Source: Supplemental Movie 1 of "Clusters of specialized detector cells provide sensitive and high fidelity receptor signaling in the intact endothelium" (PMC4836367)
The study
The authors image the inner lining (endothelium) of carotid arteries from male Sprague-Dawley rats with a side-viewing gradient-index (GRIN) microendoscope placed inside the intact vessel, and ask how a field of about 200 endothelial cells handles an agonist, acetylcholine.

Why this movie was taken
It records the endothelium of an artery held at 60 mmHg during acetylcholine stimulation (100 µM in the bath outside the vessel; estimated about 100 nM at the lumen). The endothelium is loaded with the calcium dye Oregon Green 488 BAPTA-1 (brighter when calcium rises). Single panel; grey shows the cells, and green is probably frame-to-frame calcium activity overlaid, as in the paper's figures (the movie has no caption of its own). Widefield fluorescence at 5 Hz; the printed clock runs 0.0 to 44.2 s. The moment of acetylcholine arrival is not marked. The round field is about 0.5 mm across; the white scale bar is unlabelled, probably 100 µm.

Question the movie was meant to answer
How does calcium activity in the endothelial cells behave in space and time during exposure to acetylcholine?

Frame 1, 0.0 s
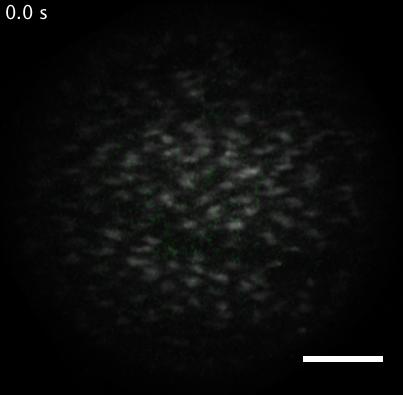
The endothelium lining this pressurised carotid artery is close to rest, with little sign of coordinated calcium activity. It is a single sheet of flat cells facing the lumen, seen as many separate, elongated bodies that share a rough orientation, probably along the vessel axis. The grey picture is one fixed image under every frame, and it closely matches how much calcium activity varies at each point over the whole movie. It is therefore a map of responsive cells, as in this group's related work (PMC4704526), and says nothing about resting calcium or dye loading now. The dimmer periphery partly reflects the lens and the vessel's curvature.

In other work, acetylcholine binds endothelial M3 muscarinic receptors, and Gq and phospholipase C then make IP3, which opens calcium channels on the endoplasmic reticulum. The calcium drives nitric oxide production and hyperpolarisation, which relax the underlying smooth muscle. Here acetylcholine must cross the wall from outside, so the cells should meet only a small, gradually arriving dose. The experiment asks whether they answer together, as scattered responders, or as waves passing between neighbours.

The activity overlay shows only faint, scattered speckle that outlines no whole cell, so it is probably noise or very weak activity. Acetylcholine has probably not yet acted, though its arrival is unmarked.

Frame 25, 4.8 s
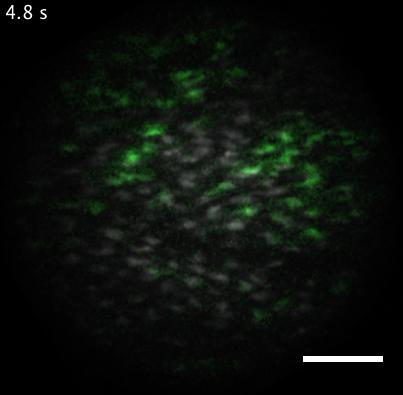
The endothelium has begun to answer, probably because acetylcholine has now reached the lining, and it does so in separate clusters of cells. The sheet stays quiet until about 3.2 s. By 4.0 s small groups are active on opposite sides of the field, roughly 200 µm apart if the bar is 100 µm, with others near one edge. By 4.8 s these groups have grown and brightened, and activity now fills whole cell bodies, while many central cells between them remain silent.

Near-simultaneous starts so far apart argue against one wave from a single origin. The first cells are probably more sensitive, perhaps carrying more M3 receptors, or met the drug earlier through uneven diffusion across the wall. The abrupt onset fits regenerative release, in which calcium helps IP3 receptors open further. Clusters extending into adjacent cells could reflect cell-to-cell spread or neighbours crossing threshold later; this interval cannot separate the two.

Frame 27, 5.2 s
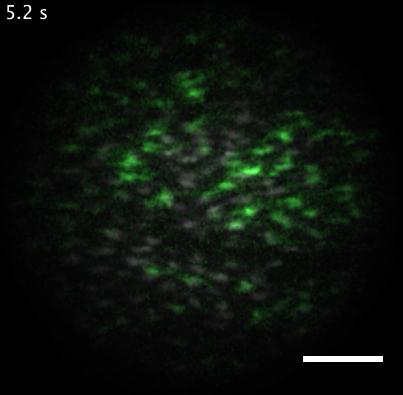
The endothelium is recruiting cells into the response, while some of the first responders are already leaving their rising phase. Over 0.4 s, activity brightens in cells along the inner margins of the two large clusters and appears in a few cells of the previously silent centre. Several separated cells on the quieter side of the sheet also strengthen, with inactive neighbours between them. Meanwhile, activity dims in some early cells toward the outer edges. If the overlay reports frame-to-frame change, those cells' calcium is probably levelling off near its peak rather than already back at rest.

The inward recruitment could reflect IP3 or calcium passing through gap junctions, but the isolated responders fit better with cells crossing their own thresholds as acetylcholine builds up. Probably both contribute. Each cell seems to run a brief, steep release phase, probably limited by calcium feedback on IP3 receptors, so staggered starts keep the sheet's overall activity going.

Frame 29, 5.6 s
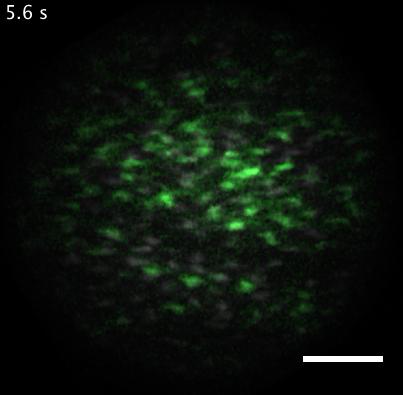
The endothelium is now drawing in the cells between its two first clusters, so activity that began at separate sites is merging into a patchy central band, and more of the sheet is rising now than at any moment so far. Over 0.4 s, several previously silent central cells strengthen progressively. The upper group and the flank that started first fade, while the outermost cells of the opposite flank are still strengthening. Activity is therefore shifting inward, with each side on its own schedule.

Recruitment remains uneven. Some central cells stay nearly silent beside active ones, and on the quieter side a new cell switches on while separated responders persist. In mesenteric arteries, IP3 itself ranges only about 14 µm, yet calcium waves cross the endothelium at about 70 µm/s because each cell makes fresh IP3 (PMC12243451). The gap here, roughly 100 µm wide if the bar is 100 µm, closes from both sides within about a second, which such a wave could do. Regenerative spread is therefore as plausible as staggered thresholds, and the silent cells left behind suggest that both contribute.

One cell beside the first cluster is still intensifying while its neighbours dim, perhaps reflecting differences in receptor number or store release. Fading overlay again probably means slowing rise, not recovery.

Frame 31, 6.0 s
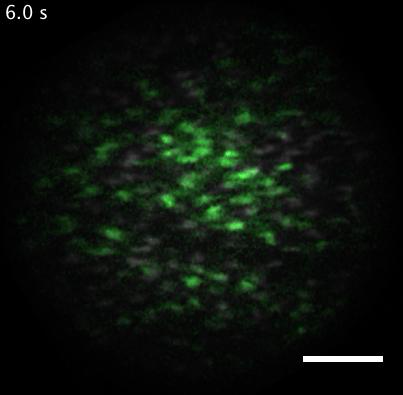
The endothelium is passing the rising phase of its response from early cells to later ones, and activity is now concentrated in the centre of the sheet. Over 0.4 s, several slow central cells strengthen steadily, and beside them an arc of adjacent cells around a quieter patch intensifies almost together. Meanwhile the flank that started first loses more than half of its activity and the uppermost group about a third, whereas the opposite flank, which started later, is still near its peak.

Turnover is not a clean inward front. Two central cells drop out while their neighbours are still rising, and isolated cells far from the centre, including one on the lower flank, strengthen. The arc could reflect local coupling or simply neighbours sharing similar sensitivity; their near-simultaneous rise fits shared sensitivity slightly better.

A typical cell's rising phase lasts about a second, including the overlay's smoothing, so the longer sheet response is built from staggered starts rather than slow rises. IP3 supply and receptor feedback probably end each release phase. The fading cells may still hold raised calcium, which the overlay would not show.

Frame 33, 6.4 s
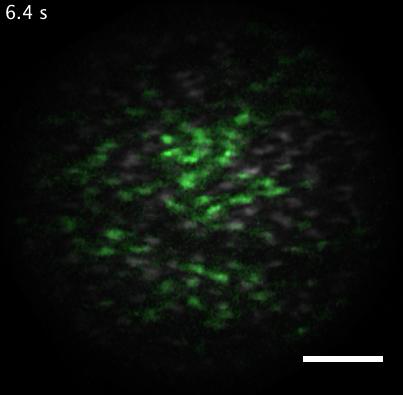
The endothelium keeps handing the rising phase from cell to cell, with neighbours still out of step. In the left centre, activity leaves one compact body and appears about 10-15 µm away within 0.4 s (if the bar is 100 µm). That pace, roughly 25-40 µm/s, could suit a calcium wave within one cell, but the first patch goes quiet while the second brightens on its own, so an adjacent cell rising later is more likely. In another cell to its right, one end goes quiet while the other stays active, with the same two explanations.

Central cells that peaked earlier drop out within two frames. Their silence means only that calcium has stopped rising; the overlay cannot tell whether it stays high or is already falling. Meanwhile the arc persists, a cell below it strengthens, and a pair on the lower flank intensifies as cells beside it fade. With neighbours out of phase and no clean front, each cell's own timing probably matters at least as much as spread from the first clusters.

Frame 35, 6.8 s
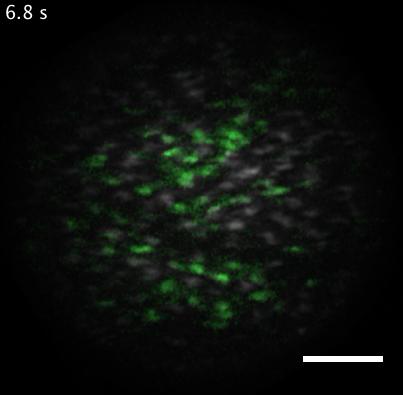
The endothelium's first round of calcium rises is thinning in the centre, while later cells, many on the lower flank, carry on. Over 0.4 s, much of the arc goes quiet, and activity also drops in several central cells. Meanwhile one cell on the left of the lower half intensifies, several cells further down strengthen, and a pair there stays active beside neighbours that have gone quiet. An isolated cell on the opposite side strengthens too, so late responders remain scattered, as staggered thresholds predict.

In the upper central group, activity leaves a lower patch and strengthens about 20 µm away (if the bar is 100 µm). This could be a wave within or between cells, or simply neighbours peaking in turn.

The later left-central patch is now a compact body of its own, about 16 µm from the spent one, which supports two neighbouring cells rising in turn rather than calcium sweeping through one cell.

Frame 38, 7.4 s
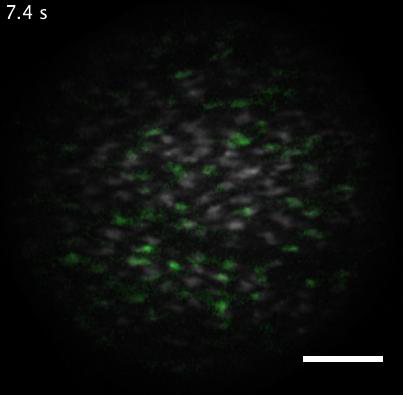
The endothelium's first round of calcium rises is winding down in the centre while a second round begins in cells that fired early. Over 0.6 s most of the upper central group and nearly all of the arc fall quiet. New activity appears in separate cells near the top and on both flanks. On the flank that started first, activity is climbing again, and some cells there that rose at about 4.8 s are starting a second rise; most of the cells now peaking elsewhere had also fired before. True late first responders are mainly in the lower-left part and along the upper rim. A return in under 3 s implies that IP3 receptors recover quickly under continuing IP3 production.

One upper central cell loses activity in its middle but keeps a ring, and a lower-left cell ends up active mainly at one end, as if release finishes in one region while continuing in another, or as if neighbours overlap. Along a row on the lower flank, one cell fades as its neighbour about 30 µm away (if the bar is 100 µm) intensifies. That could be local transfer between cells, but the neighbour was already weakly active, so staggered timing explains it equally well.

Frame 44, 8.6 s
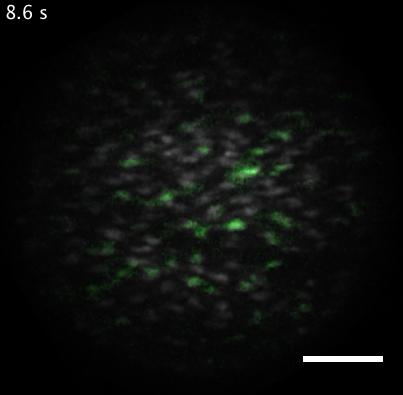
The endothelium is sending activity back into its centre, and this is a second round of rises in cells that have already fired. Several central cells begin rising between 8.0 and 8.2 s and are strongly active by 8.6 s, while activity fades in the upper margin and much of the lower flank. The two brightest peaked first at about 5.6-5.8 s and peak again now, about 3 s later; nearly all cells peaking at this moment had fired before. IP3 receptors recovering from calcium inhibition, with SERCA pumps refilling the store, would allow this while acetylcholine keeps IP3 high.

Two of these cells rise as neighbours about 20-30 µm away fade (if the bar is 100 µm). Signalling between neighbours could explain this, but nearby cells stay silent, so staggered timing remains likely. In the brightest cell, activity starts in the thick body and extends into the adjoining area by 8.4-8.6 s, which modestly supports release spreading within a cell, unless an underlying neighbour joined in.

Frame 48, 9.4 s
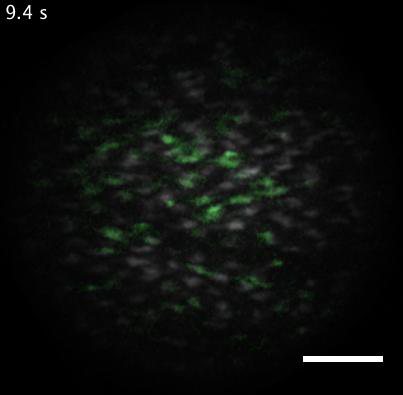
The endothelium is sustaining its central activity by turnover: cells rising at 8.6 s finish while close neighbours take over. The two strongest central cells fade between 9.0 and 9.4 s, which shows that their release phase has ended but not whether calcium stays high or falls. Around them, a quiet body begins rising at 8.8 s and is strong by 9.0 s, followed by an elongated cell beside it and then by cells further along the same axis.

The clearest hand-off is beside the brightest cell. Its thick body quiets first while its other end stays active, and a neighbour about 25 µm away (if the bar is 100 µm) rises from 9.0 s. In the upper centre, activity also extends 20-30 µm from one active cell into an arc within about 0.6 s. These sequences strengthen the case for local spread between cells, but neighbours with similar timing could produce them too. In mesenteric endothelium such spread depends on fresh IP3 production in each touching cell more than on diffusion through gap junctions (PMC12243451). Separate starts on the left flank still argue against one sheet-wide wave.

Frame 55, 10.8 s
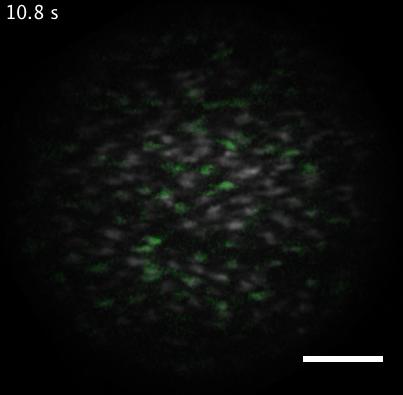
The endothelium is shifting from a concentrated central burst to weaker, dispersed activity. Most of the strong central cells go quiet by 10.0-10.4 s, while separate cells start rising toward the upper margin, along the lower flank and among the spent central cells. No front links these starts, so individual timing under continuing IP3 production probably still dominates. Second rises are generally smaller than first ones, perhaps because stores or IP3 receptors have not fully recovered.

One lower-left cell instead rises steeply from 9.6 s and peaks near 10.2 s. It was almost silent in the first round, so this is its first full response, about 4 s behind most of the sheet, and its release phase lasts about a second, as in other first responses. A neighbour against it joins by 10.4 s, then cells about 40 µm away (if the bar is 100 µm) are active by 10.8 s. This ordered sequence fits local transfer, though staggered thresholds remain possible.

In an elongated central body, activity begins in the tapered part and strengthens in the thick part between 10.4 and 10.8 s, which could be a wave within one cell or two neighbours rising in turn.

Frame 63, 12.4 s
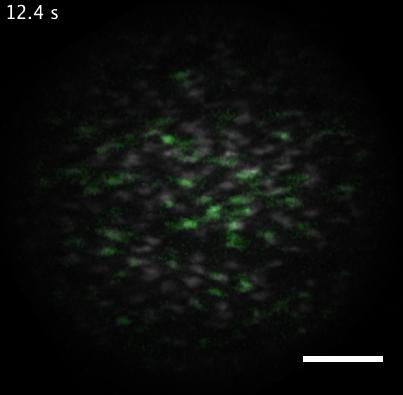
The endothelium is firing in its centre again, and individual cells are now on their third rise: one bright central cell peaked at 5.6, 8.6 and 11.8 s, another at 5.8, 8.6 and 12.2 s. Central activity is therefore repetitive, with bursts around 6, 9.5 and 11.4-12.4 s and lulls between. Such cycling would fit IP3 receptors recovering from calcium inhibition about every 3 s. It also means calcium either fell partway first or stepped up from a plateau, which the overlay cannot show.

Local spread gains some support. In the upper-central ring of cells, activity passes from the top (11.0 s) down one side (11.4-11.8 s) to the underside (12.4 s), roughly 50 µm if the bar is 100 µm. Beside one strongly rising central cell, a thin region activates by 11.4 s and the thick body beyond it by 12.2 s, either a wave within that neighbour or two cells in turn.

Meanwhile the lower-left cluster peaks and fades as separate left-flank cells start, so there is still no sheet-wide wave.

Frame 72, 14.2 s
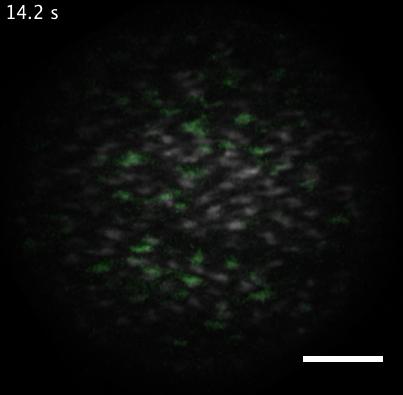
The endothelium's central burst spends itself, and the rising phase passes to surrounding cells, repeating the alternation seen near 7.4 and 10.8 s. Central cells keep turning over until 13.2 s and mostly go quiet by 13.6 s, the lowest point of the sheet's activity since the response began. Their calcium has stopped rising, but the overlay cannot show how far it falls. Separate cells above, to the left and on the lower flank then activate, with no connecting front. IP3 receptor inhibition or partly emptied stores could impose this pause.

Sequences along the cell axis look like calcium sweeps but are better read as neighbours. In the centre, activity moves from one end of an elongated track to the other between 12.8 and 13.6 s, roughly 35 µm if the bar is 100 µm. In the cycle before, the same two ends peaked about 1.4 s apart (9.6 and 11.0 s), so they probably belong to different cells. An elongated pair on the lower flank shows the opposite direction with a delay of about 0.6 s, yet fired together at 10.0 s. Delays that change between cycles argue against both a fixed intracellular wave and a fixed relay.

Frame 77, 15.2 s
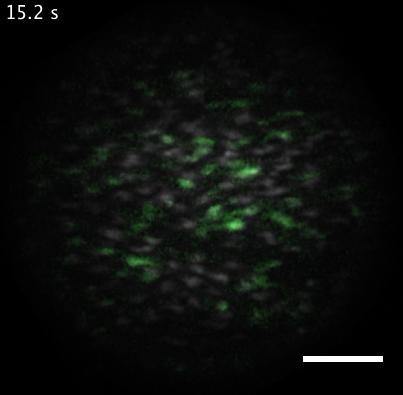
The endothelium is starting another central burst about 3 s after the last, as the cycling idea predicts. Cells quiet at 14.2 s rise again: one by 14.4 s, another about 65-70 µm away (if the bar is 100 µm) by 14.6 s, and a third strongly by 15.0-15.2 s. Each also fired in the burst around 12 s. Cells between them stay silent, so these are probably separate starts, as local recovery of IP3 receptors and stores under steady IP3 would allow.

Around the first cell, two neighbours 25-30 µm away become active by 15.0-15.2 s, a delay that suits local transfer or slightly later thresholds. In the upper centre, activity shifts about 25 µm between 14.2 and 14.6 s, again compatible with local spread. Lower-central cells meanwhile fall quiet.

The first cell's fourth steep rise (5.8, 8.6, 12.2 and 15.0 s) suggests that its calcium falls at least partly between firings, because a cell held at a plateau could not keep climbing by similar steps.

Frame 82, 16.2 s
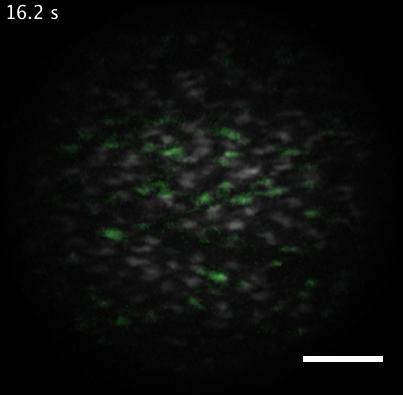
The endothelium is relaying the central burst from cell to cell, and here the order looks more like local spread. The lower central cell that was strongest at 15.2 s loses activity by 15.6-15.8 s, and the one about 30 µm away (if the bar is 100 µm) quiets by 16.0 s. The cells just above strengthen from 15.4 s and peak around 15.8-16.0 s, followed by others farther along the axis by 16.0-16.2 s. This stepwise order fits IP3-driven release passing between touching cells. Neighbours with graded thresholds could look similar.

On the left flank, a thin active region precedes a rise in the thick body beside it, suggesting a wave within one cell or a hand-off between two. A lower-central cell also rises from 15.6 s as activity fades to its right. These sequences run in different directions, so local origins remain likely.

The order is not rigid, however. The lower central cell led its 30 µm neighbour by about 0.8 s at 8.6-9.4 s, by 0.2 s at 12.2-12.4 s and by about 0.4 s now, a variable delay that fits two cells with their own clocks at least as well as a relay.

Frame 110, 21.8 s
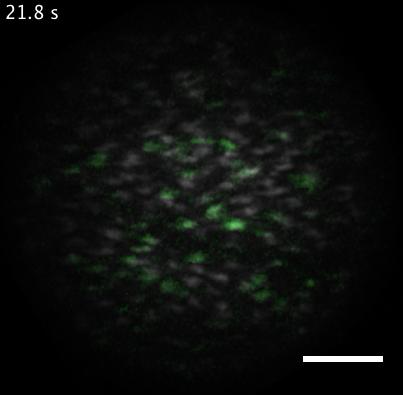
Individual endothelial cells are firing repeatedly, and single-cell cycling is now unmistakable. The bright lower-central cell peaks at 15.0 and 18.6 s, is quiet at 20.0-20.8 s and rises strongly again at 21.8 s. A neighbour about 30 µm away (if the bar is 100 µm) peaks at 15.4, 18.6 and 21.8 s. A cell higher in the centre fires at 18.0 and 21.0 s, while one on the left flank and one on the lower flank fire near 16.2 and again at 19.6-20.0 s.

These intervals of about 3-3.6 s fit IP3 receptors inhibited by calcium and then recovering under continued acetylcholine, with SERCA refilling stores. The tissue holds still, so motion cannot explain such different phases. The higher cell fired together with the lower-central one near 12.2 and 15.0 s, then led it by 0.6 s and now by about 1 s. This steady slip points to two slightly different periods rather than a relay.

The whole sheet still waxes and wanes, with lows near 17.0 and 20.6 s and a high near 18.6 s. Such bursts look like partial overlap of many separate cellular clocks, since activity spreads over centre and flanks without a common front.

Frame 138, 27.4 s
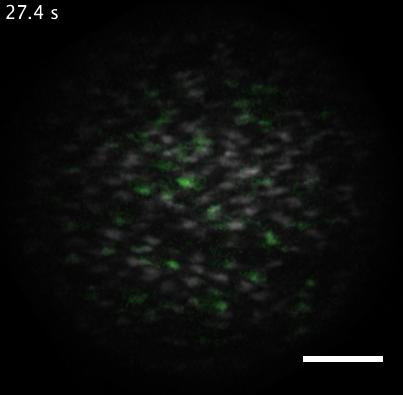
The endothelium is still firing almost as often as before, though some rises are shrinking, and individual cells keep time differently. The bright lower-central cell peaks at 22.0 s, goes quiet at 22.8-23.6 s, peaks again at 25.0 s and is silent at 27.4 s. Its neighbour about 30 µm away (if the bar is 100 µm) fires at 21.8, 24.6 and 27.2 s, so it now leads, although it followed at 15 s. Its rises have also fallen to about a third of their size at 18.6 s. A third cell to their left fires at 21.4 and 25.8 s.

This drift shows that each cell's own release and recovery cycle sets its rhythm, with any coupling too weak to hold these neighbours in lockstep. Their periods run from about 3.0 s in the neighbour through 3.2 s in the bright cell to 4.4 s in the third. Calcium feedback on IP3 receptors and store refilling could differ between cells. Persistent cycling implies continuing IP3 production, while the shrinking rises in some cells suggest that store content or receptor drive is beginning to fall.

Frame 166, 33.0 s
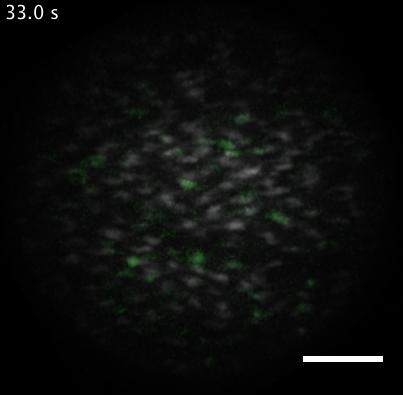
Individual endothelial cells keep cycling, but the sheet's response is now running down. Between 27.4 and 33.0 s, detected calcium rises are about a quarter less frequent than in the previous five seconds, and the typical rise is about a quarter smaller. The loss is uneven: one right-central cell, among the strongest early on, has produced no clear rise since about 25 s, while a cell on the right and several in the upper centre still fire strongly. Dye bleaching alone should dim all cells more evenly, so desensitisation, falling IP3 or incomplete store refilling probably contributes.

The central leader peaks at 27.4, 30.4 and 33.0 s, and the lower-central cell about 80 µm away (if the bar is 100 µm) follows at 28.2 and 31.2 s. Thin cells between them are weakly active as the follower fires, so a relay is possible, but the two fired together at 12-15 s, so closely matched periods probably preserve the lag.

Other cells slip: one on the right fires near 28.4 s but again only near 32.4 s. Periods of about 3 s in some cells and 4 s in others fit differing IP3 receptor recovery and store refilling.

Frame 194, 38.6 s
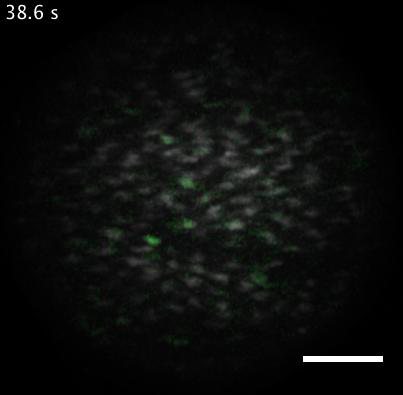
Individual endothelial cells keep cycling about 35 s after the response began, but with smaller rises, and one local group repeats its firing order. In the upper-central chain, one cell starts first (33.4 and 36.8 s) and cells about 20-50 µm away (if the bar is 100 µm) follow by up to about 0.8 s (33.6-34.0 and 37.2-37.6 s). Several of these cells fired out of step before about 23 s and have stayed nearly aligned since about 26 s. That strengthens the case for local coupling, though cells with temporarily matched cycles could look the same.

The central leader fires again near 33.0, 35.8 and 38.8 s, keeping its period of about 3 s. The lower-central cell follows at 34.2 s with less than half its previous rise, then only weakly, so its link to the leader looks loose. Two lower cells about 80 µm apart instead both return after 3.8 s.

Different rhythms suggest cell-specific IP3 receptor recovery or store refilling. The typical rise is now about 60% of its size in the early twenties, so desensitisation, falling IP3, slow store refilling or some dye bleaching is reducing the response even as cycling persists.

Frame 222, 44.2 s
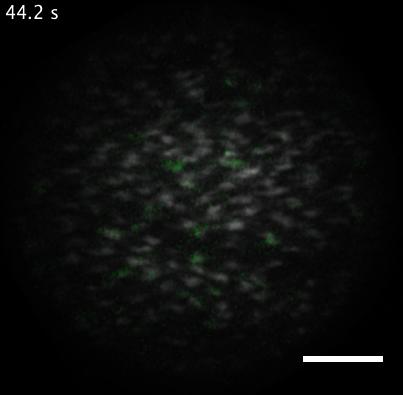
Individual endothelial cells keep cycling to the end of the movie, though weakly, and firing orders that looked reproducible do not hold. A lower-left cell is strong at 38.6 s, a cell just beyond it at 39.6 s and others farther out at 40.0-40.8 s. At 43.2-43.6 s the first three fire almost together, and around 33-34 s the farther cell had fired first. These cells therefore have different periods, about 3.6 to 4.4 s, rather than a fixed relay. The upper-central cells also return near 40.4-41.6 s in a changed order.

The best hint of local spread is at 42.2-42.6 s, when a thin active track joins the lower-left cell to an active neighbour about 50 µm away (if the bar is 100 µm) just before it fires.

The central leader returns near 38.8 and 41.6 s, now weakly. The bright lower-central cell fires near 42.0 s and is silent at 44.2 s, so a relay between them looks unlikely.

Overall, cell-specific IP3 receptor recovery and store refilling probably set the rhythms, with coupling at most local. Rises are now fewer and about half their size near 20 s, so the response is running down, with no sheet-wide wave.

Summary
The carotid endothelium answers acetylcholine as a sheet of cells that fire calcium rises repeatedly, each largely on its own schedule. In other work, M3 receptors drive IP3 production and calcium release from the endoplasmic reticulum, which leads to nitric oxide release and hyperpolarisation that relax the muscle; in this artery the rise depends on store calcium and IP3 receptors (PMC4704526). The sheet is quiet until about 3.2 s. One flank starts at about 3.5 s, the upper edge and the opposite side follow by 4.0 s, and by 5.2-6.4 s recruitment fills the centre, with sheet activity highest at 5.6 s. The lower left responds last. Second rises begin by 7.4 s, and cells then cycle about every 3.4 s (mostly 3-4 s) to the end at 44.2 s. Partial overlap of these cycles makes weak sheet-wide bursts, for example near 12.5, 15 and 18.6 s.

The response runs down. Compared with 14-22 s, rises after 38.6 s are about 40% less frequent and about half as large, and unevenly so between cells. Desensitisation, falling IP3 or poor store refilling could cause this, with some dye bleaching. The grey cell map is a fixed backdrop, so it cannot report resting or sustained calcium.

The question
During acetylcholine exposure, calcium activity starts in separate cell clusters, spreads through most of the visible sheet within about 3 s, then persists as repeated, asynchronous and gradually weakening rises in individual cells. First responses tend to come later farther from the first cells, as local spread would predict, but with wide scatter, and no single wave crosses the sheet. Later on, neighbouring cells are barely more in phase than distant ones. The movie shows this pattern clearly at 4.0-4.8, 5.2-6.4, 8.6, 16.2 and 44.2 s. It cannot show absolute calcium or full recovery, because the overlay reports change, nor fully separate local spread from staggered thresholds. Arrival is unmarked and there is no untreated control, so acetylcholine as the cause rests on timing here. A companion movie supports it: the peak active area grows from about 3% of the imaged area at 3 µM to about 17% at 300 µM.

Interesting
1. The first responders form separated clusters (4.0-4.8 s). They could be patches of more sensitive cells, or places the drug reached first. I am confident of the pattern, not the cause. In a companion movie, repeating acetylcholine after 30 minutes reproduced much of the firing order, which favours a fixed local property of the cells or the wall above them. Applying acetylcholine uniformly through the lumen at several doses, then staining M3 receptors in the same cells, would separate these.

2. Cells keep their own rhythms: one central cell returns about every 3.0 s, and one about 50 µm from it (if the bar is 100 µm) about every 4.4 s. A pair 30 µm apart slips from one leading to the other leading between 15 and 25 s. I am confident of this, since it holds in every-frame timing. In young rat carotids, about 94% of cells oscillated at 0.24 Hz (PMC5345132), in line with this. Different IP3 receptor recovery or store refilling could set each period; partly inhibiting SERCA, or uncaging IP3, would test it.

3. Local coupling is weak at most. Upper-central cells align from about 26 s and repeat an order at 33.4-34.0 and 36.8-37.6 s, but not near 41 s, and a lower-left sequence at 38.6-40.8 s is not replayed at 43 s. Confidence in a relay is low. In mesenteric endothelium, waves at about 70 µm/s do not need diffusion through gap junctions (PMC12243451), and common blockers inhibit IP3-evoked release itself (PMC9328419). Uncaging IP3 in one cell, or ablating a leader, would be a cleaner test.

